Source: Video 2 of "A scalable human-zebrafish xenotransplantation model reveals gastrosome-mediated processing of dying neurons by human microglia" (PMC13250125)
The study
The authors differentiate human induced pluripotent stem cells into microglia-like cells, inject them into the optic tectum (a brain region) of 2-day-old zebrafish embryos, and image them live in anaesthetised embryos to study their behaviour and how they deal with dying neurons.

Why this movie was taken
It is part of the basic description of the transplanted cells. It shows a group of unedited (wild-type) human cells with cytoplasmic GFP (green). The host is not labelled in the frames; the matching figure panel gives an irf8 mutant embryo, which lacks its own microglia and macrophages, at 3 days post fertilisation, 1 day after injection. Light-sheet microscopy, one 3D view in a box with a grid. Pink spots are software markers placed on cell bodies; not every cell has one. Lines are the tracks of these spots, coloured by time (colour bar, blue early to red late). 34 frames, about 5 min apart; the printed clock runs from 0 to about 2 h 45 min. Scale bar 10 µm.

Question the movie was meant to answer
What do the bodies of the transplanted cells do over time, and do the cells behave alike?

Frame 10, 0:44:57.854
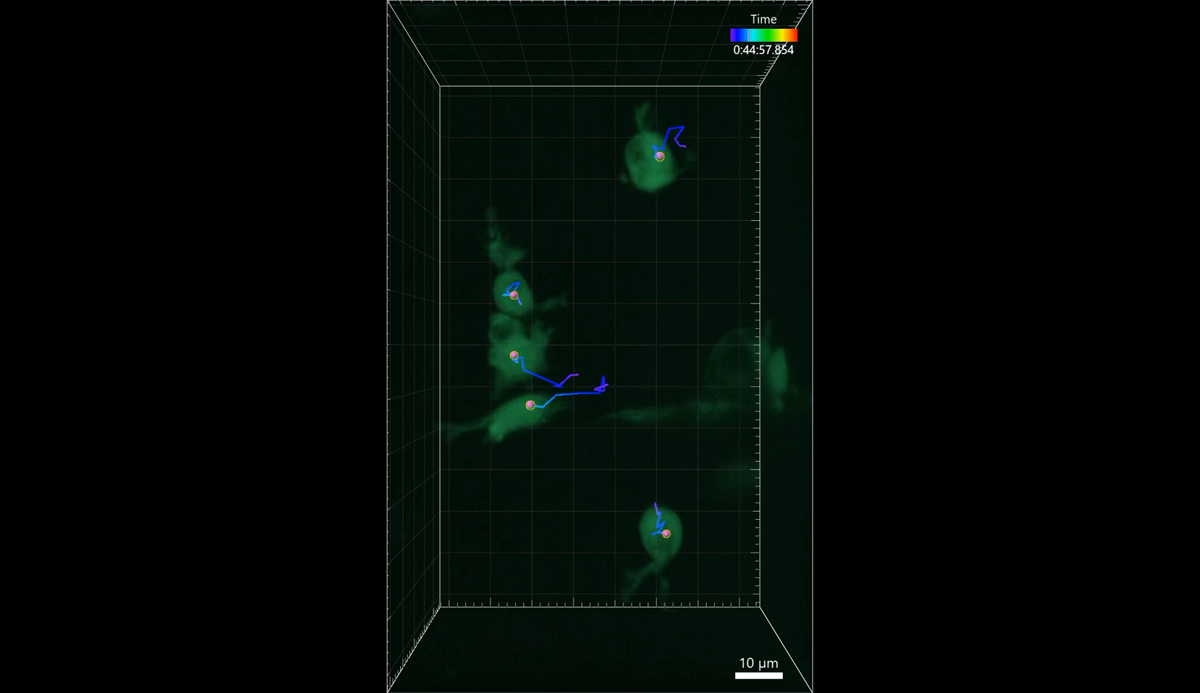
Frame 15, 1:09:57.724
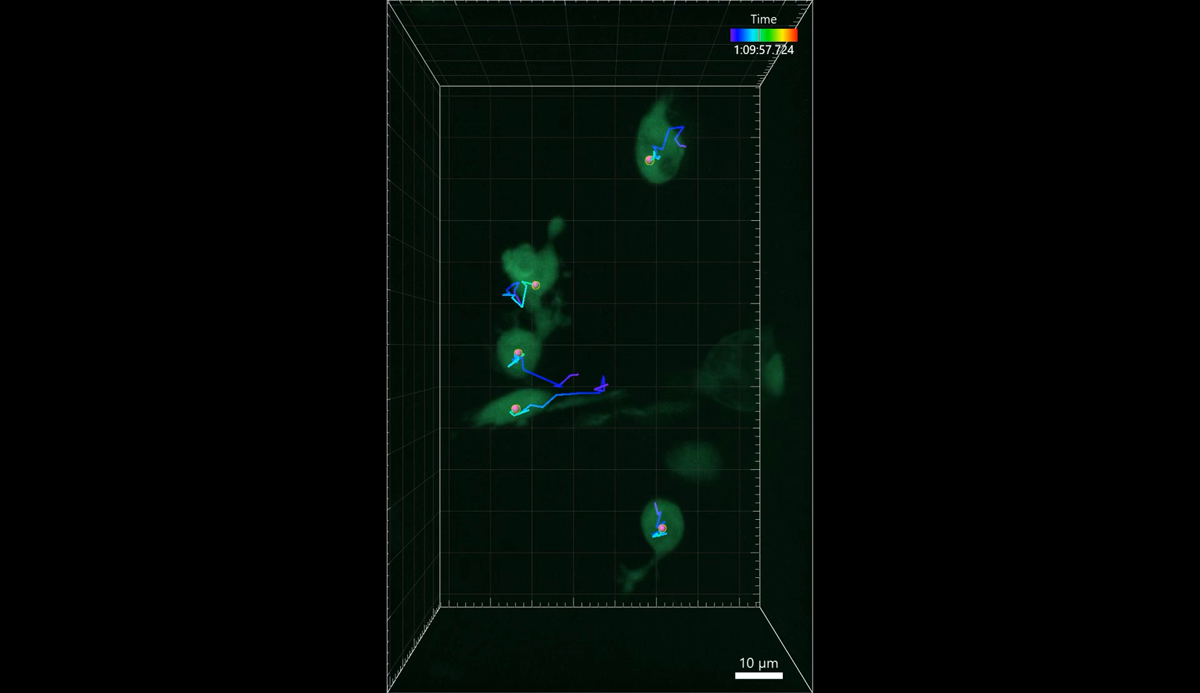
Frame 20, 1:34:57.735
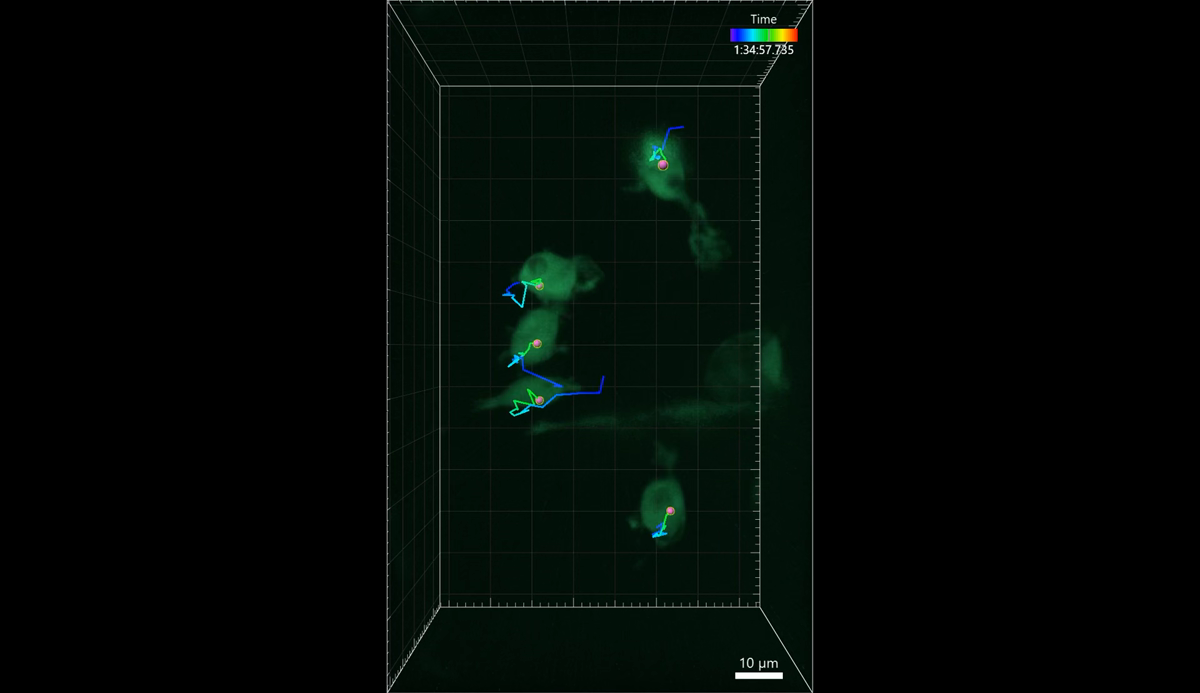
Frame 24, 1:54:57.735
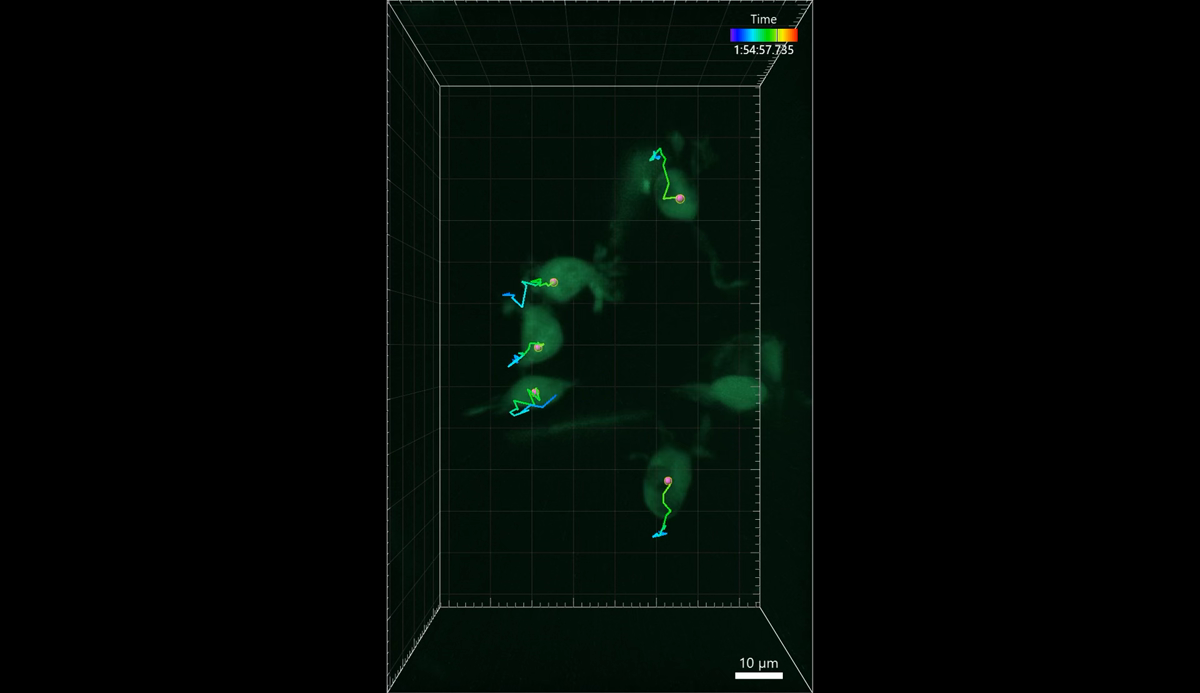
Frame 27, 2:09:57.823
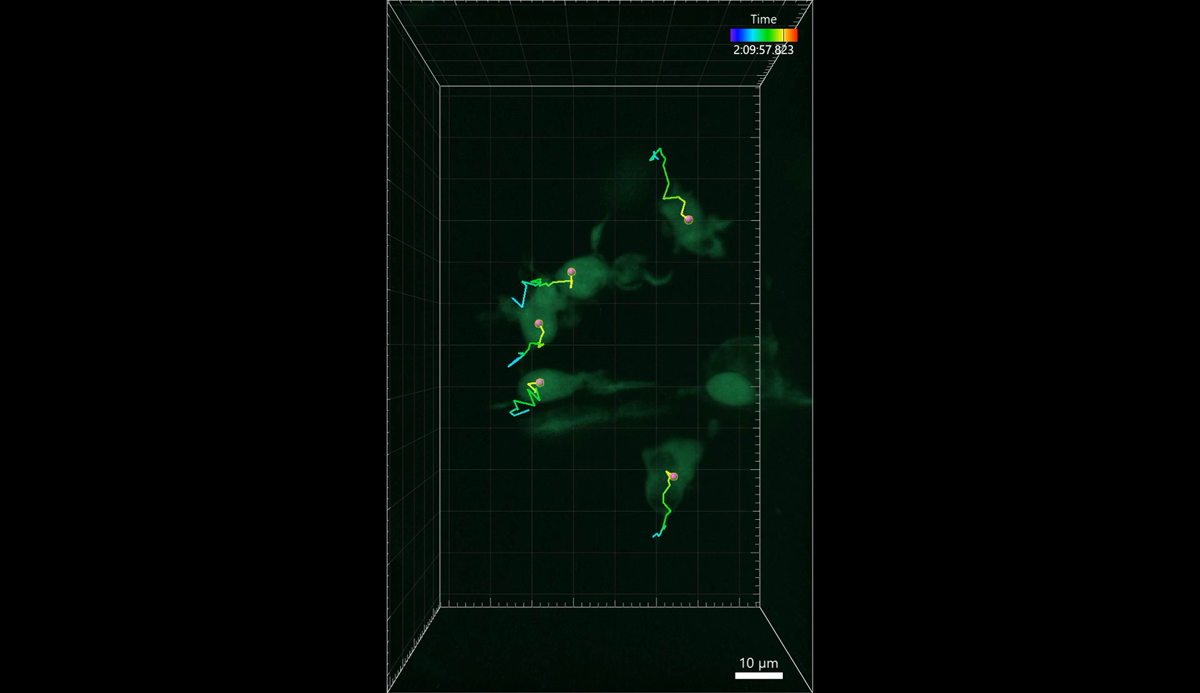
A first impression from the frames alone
The tufted cell's advances follow overlap with neighbours, and it turns away when close to another cell. Frames show: the former leader's curved arms reach the tufted cell at frames 10-12, then the tufted body advances away at 12-15. The leader pushes a broad process onto it again at 26-28, and the tufted cell then makes its longest run away at 30-34. Its looped trunk comes close to the uppermost cell at 32, is gone at 33, and the body turns along a new process and passes beside that cell. Inference: contact-triggered repolarisation or repulsion could time the stop-and-go motion and space the cells. Established: contact repulsion occurs in macrophage-lineage cells such as fly hemocytes, and microglia tile tissue. Chance is a serious alternative with so few encounters, and overlap in projection does not prove contact.

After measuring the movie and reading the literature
Neighbour touch does not time this microglia's moves
One transplanted human microglia-like cell's starts and turn do not follow touches by its neighbours in this movie; it moves roughly where its own arms already point, as four of the six cells measured do.

The tests that would settle this, true 3D distances, two-coloured membranes and many embryos, cannot be run on a rendered movie. What can be tested goes against the first reader's link between contact and movement, in one tufted cell, one long association and one approach.

The listed events are there. Arms of the lower cell reach the tufted cell about frames 9-11, its body jumps 3.9 µm at 12-13, the two overlap broadly at 26-28, and the fastest run is at 31-34. But the cells do not meet twice: in projection they are joined at a low threshold in all 22 frames from 8 to 29. Equal marker size makes real contact plausible. Through this time the tufted cell creeps sideways at about 12.5 µm/h, with no lasting rise after the push, and runs only once the join is lost. Steps were smaller with contact (1.17 µm, n=22) than without (2.68 µm, n=7). Direction away from the lower cell predicts its moves at chance, 9 of 24 circular shifts doing as well.

Nor does it turn away from the uppermost cell. Heading swings across that cell's bearing while centre distance keeps falling, to 12.1 µm at the end. The trunk facing it does vanish between frames 32 and 33: one event, with a possible depth offset.

A simpler description is that the body goes where its own process already points: median error 16 degrees over 15 moves, no circular shift as good, and 20 degrees with the body excluded. Four of six measured cells behave this way: this one, the lower cell and the bottom cell here, and the lone cell of Video 1. The uppermost cell does not (74 degrees), and the cell under the leader is unclear (68 or 48 degrees, by mask). In the tufted cell a constant rightward heading fits frames 9-30 at least as well (12 against 21 degrees, n=12), so the process rule earns its keep mainly in the final turn. That processes pull the body is inference, and what attracts them is invisible.

Other movies agree that contact is neither needed nor enough. The Video 1 cell jumps, pauses and turns with no close neighbour. In Video 3 one pair stays joined in projection in 118 of 120 frames.

No contact analysis was found in the paper's searched text, Figs 1-4 or Supplementary Figs 1-2. Microglial contact repulsion is already proposed in mouse retina and culture. Fly hemocyte collisions resolve in minutes, so a brief effect could be missed at 5 min.

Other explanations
1. Contact-triggered repolarisation or repulsion. For: the frame 12-13 jump follows arm contact and points roughly away from L (32 degrees off); similar depth; the trunk facing U is replaced. Against: about 22 frames of contact without a lasting change of rate at 26-28; fast run after contact is lost; away-from-L at chance; T closes on U; Video 3 pair stay together; Video 1 cell moves alike without a neighbour. About 0.1 as main cause; a contribution to one jump or to the frame 33 trunk loss is not excluded.
2. Steady persistent drift along a tissue direction. For: constant rightward heading fits frames 9-30 as well as or better than processes (12 against 21 degrees). Against: does not give the turn at 32-34. About 0.3.
3. Process searching for an unseen apoptotic neuron. For: looped, cup-like tips; such cups are shown in other cells (Fig. 2G,H). Against: unlabelled here. About 0.4 as the reason processes go where they do; compatible with the best explanation.
4. Steric steering round U late on. One event, possible depth offset. About 0.2.
5. Marker jitter or common drift. Body centroids were used and cells move in different directions. Below 0.05.
These overlap and do not sum to one.

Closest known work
Nearest: PMC8608893 (opened): mouse retinal microglia in organ culture; time-lapse and modelling conclude that direct cell-cell contact repulsion matters most for regular spacing. Same proposed behaviour; differs in species, tissue and quantified populations. Left as new: only a possible human-in-zebrafish example, which this movie does not establish.
PMC12157663 (opened): cultured mouse microglia; process contacts mostly brief, read as contact-dependent repulsion, and CD72 prolongs them. Here the T-L association is long.
PMC4398973 (opened): fly hemocyte contact inhibition with collision-aligned kinematics over minutes; 5 min sampling could miss this.
PMC9674339 (opened): zebrafish microglia reach dying neurons with branches and, without dynamic microtubules, migrate toward targets. Related; no neighbour-contact test in the passages read.

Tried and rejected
Process rule as general: rejected; U fails and S depends on the mask, although most shifts do worse for U (1 of 32 as good) and 0 of 26 do as well for S with the body-excluded mask (6 of 26 with the other). Process rule as the only account of T: weakened by the constant-heading fit over frames 9-30. Step timing against joining at lags 0-5: lower after contact at lags 0-4; lag 5 opposite but with 2 no-contact frames. Absolute depth from marker size: rejected, camera angle unknown. Bottom cell as a contact-free control: set aside because a dim cell lies nearby. Repeated frames: none.

